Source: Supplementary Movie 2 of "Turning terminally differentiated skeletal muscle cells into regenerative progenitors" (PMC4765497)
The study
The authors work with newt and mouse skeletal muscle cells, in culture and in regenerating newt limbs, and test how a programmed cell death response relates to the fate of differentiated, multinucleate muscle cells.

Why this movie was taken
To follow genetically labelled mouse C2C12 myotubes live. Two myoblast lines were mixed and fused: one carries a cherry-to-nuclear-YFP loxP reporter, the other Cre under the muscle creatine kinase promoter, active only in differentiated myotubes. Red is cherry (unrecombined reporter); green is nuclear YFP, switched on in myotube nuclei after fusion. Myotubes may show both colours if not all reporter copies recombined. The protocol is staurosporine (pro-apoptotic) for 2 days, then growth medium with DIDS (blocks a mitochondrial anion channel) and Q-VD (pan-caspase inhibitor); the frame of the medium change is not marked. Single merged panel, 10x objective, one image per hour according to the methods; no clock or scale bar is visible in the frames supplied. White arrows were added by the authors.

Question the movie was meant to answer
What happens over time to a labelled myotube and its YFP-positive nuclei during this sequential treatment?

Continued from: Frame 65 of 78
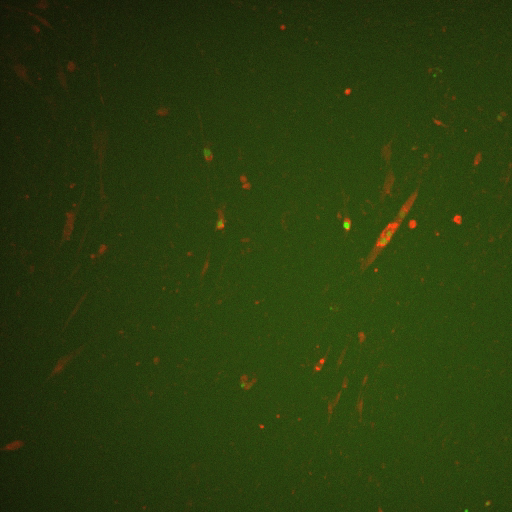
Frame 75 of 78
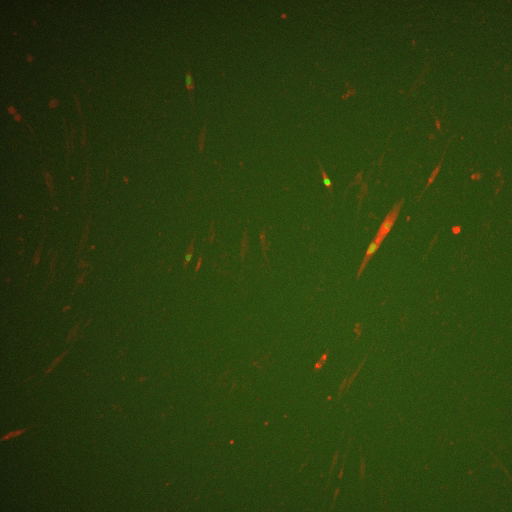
The two YFP-positive cells now behave as separate, living cells, which strengthens the case that the followed muscle piece divided into two. The lower cell first trailed the upper one upward, narrowing their gap for about three images; it then reversed while the upper kept climbing, so their separation is now more than double. During the approach a cherry-only body came away from the lower cell, reached the upper one and was later left behind. It was probably an overlapping myoblast, although shedding of another YFP-negative piece cannot be excluded, and while it lay between them the two cells looked joined. Each now keeps one smooth nucleus in its own cherry spindle, with no visible bridge. Independent, reversing migration is hard to explain by recoil of one stretched syncytium, but a binucleate fragment splitting would still give this outcome.

The process shed before the split persists beside the lower cell as a compact spindle without YFP. The two touching cherry balls soon became spread spindles, so they were probably mitotic daughters, not dying cells. Nearby reporter myoblasts also rounded and re-spread, consistent with continued cycling.

The YFP spindle migrated and lengthened its process around a compact, unbroken nucleus, making the dying-cell reading less likely. The thick fibre shortened only slightly and stayed multinucleate, so surviving muscle does not uniformly fragment.

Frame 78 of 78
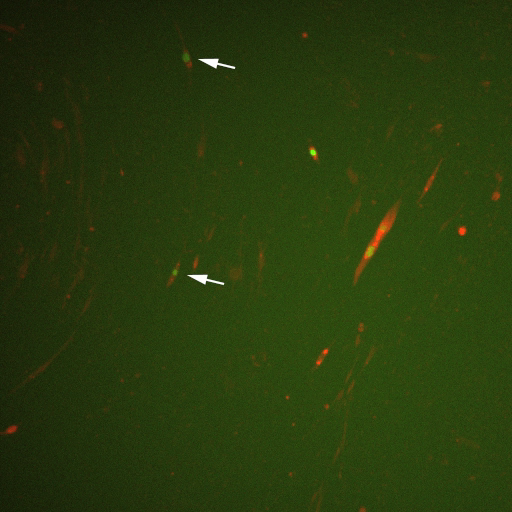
The two YFP-positive cells from the followed muscle piece end the movie alive, attached and independently motile. The upper cell climbs steadily and sends out a long, thin leading process. The lower one barely moves at first, then slides the other way as a slim spindle, widening their gap by about a fifth. Each keeps one smooth nucleus in its own cherry cytoplasm with no visible bridge, so recoil of a shared syncytium is now very unlikely. Neither divides again.

The bright YFP spindle pulls in its process, becoming nearly round, then lengthens slightly while migrating; its compact nucleus stays whole. The thick fibre remains multinucleate and almost unchanged.

Overall, most labelled myotubes broke or died, but one left a nucleated fragment that survived and probably divided after the likely wash. The movie lacks a clear mitotic figure and a marker of muscle identity, and cannot separate the contributions of staurosporine withdrawal, Q-VD and DIDS, so proliferation is well supported but dedifferentiation remains an inference.

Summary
Skeletal myotubes are syncytia whose nuclei share cytoplasm and normally stay out of the cell cycle. Muscle creatine kinase-driven Cre switches on nuclear YFP in fused cells. Times assume one frame per hour. At 0 h most myotubes were intact. By about 4 h, mononucleate cherry cells were rounding and dying, probably from staurosporine. Myotubes followed from 6–7 h, as adhesion failed under tension and they recoiled or collapsed. From about 11–19 h some tore into unequal nucleated pieces, most of which died. Between 23 and 24 h much debris vanished at once and the background dropped, probably at the change to DIDS and Q-VD. Two days of staurosporine in 24 images would mean about 2 h per image if the drug was added at the start, so all these times may be underestimates. The arrowed myotube was by then a small piece with one visible YFP nucleus. It re-spread by 34 h, shed a YFP-negative process at about 53 h and produced two YFP-positive cells at about 57 h, which migrated independently until 77 h. One thick fibre stayed multinucleate.

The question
The movie answers this partly. The followed myotube had two visible YFP nuclei on a thinning strand that stayed faintly continuous until it snapped between frames 19 and 20. The lower piece, with the fainter nucleus, rounded up and decayed; the upper survived. It recovered (25–53), lost its lower process (52–55) and became two separate, motile YFP-positive cells (58–78). Division is the best explanation, because the one visible nucleus became compact immediately before the split (frame 57) and each later cell kept its own. However, no chromosomes are resolved, a hidden second nucleus cannot be excluded, and this is one cell. Most other labelled myotubes died. Without controls, drug contributions cannot be separated, and without a muscle-identity marker, dedifferentiation is unproven.

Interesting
First, nuclei moved in opposing directions within single myotubes before and during breakage, and several tears, including the followed cell's, fell in thin stretches between nuclei. Motor-driven transport may help decide which pieces inherit nuclei. I am confident about the movement but unsure it influences breakage. Kinesin-1 knockdown, with all nuclei and microtubules labelled, would test it.

Second, the thick fibre survived the same treatment without fragmenting: it retracted, passed a nucleus through a narrow bridge, and remained a syncytium. Thickness, adhesion or maturity may protect against rupture. The survival is clear, but it is one fibre. Scoring many myotubes by width and nuclear number, or patterning adhesion, would test this.

Third, the bright YFP spindle at the right, a small survivor with one visible nucleus, lived and migrated without visible division while its nucleus became compact. Becoming small may therefore not be enough for cell-cycle re-entry. Confidence is moderate, since it might have divided later. A FUCCI reporter, EdU and staining for p21 and DNA damage would distinguish arrest from delay.

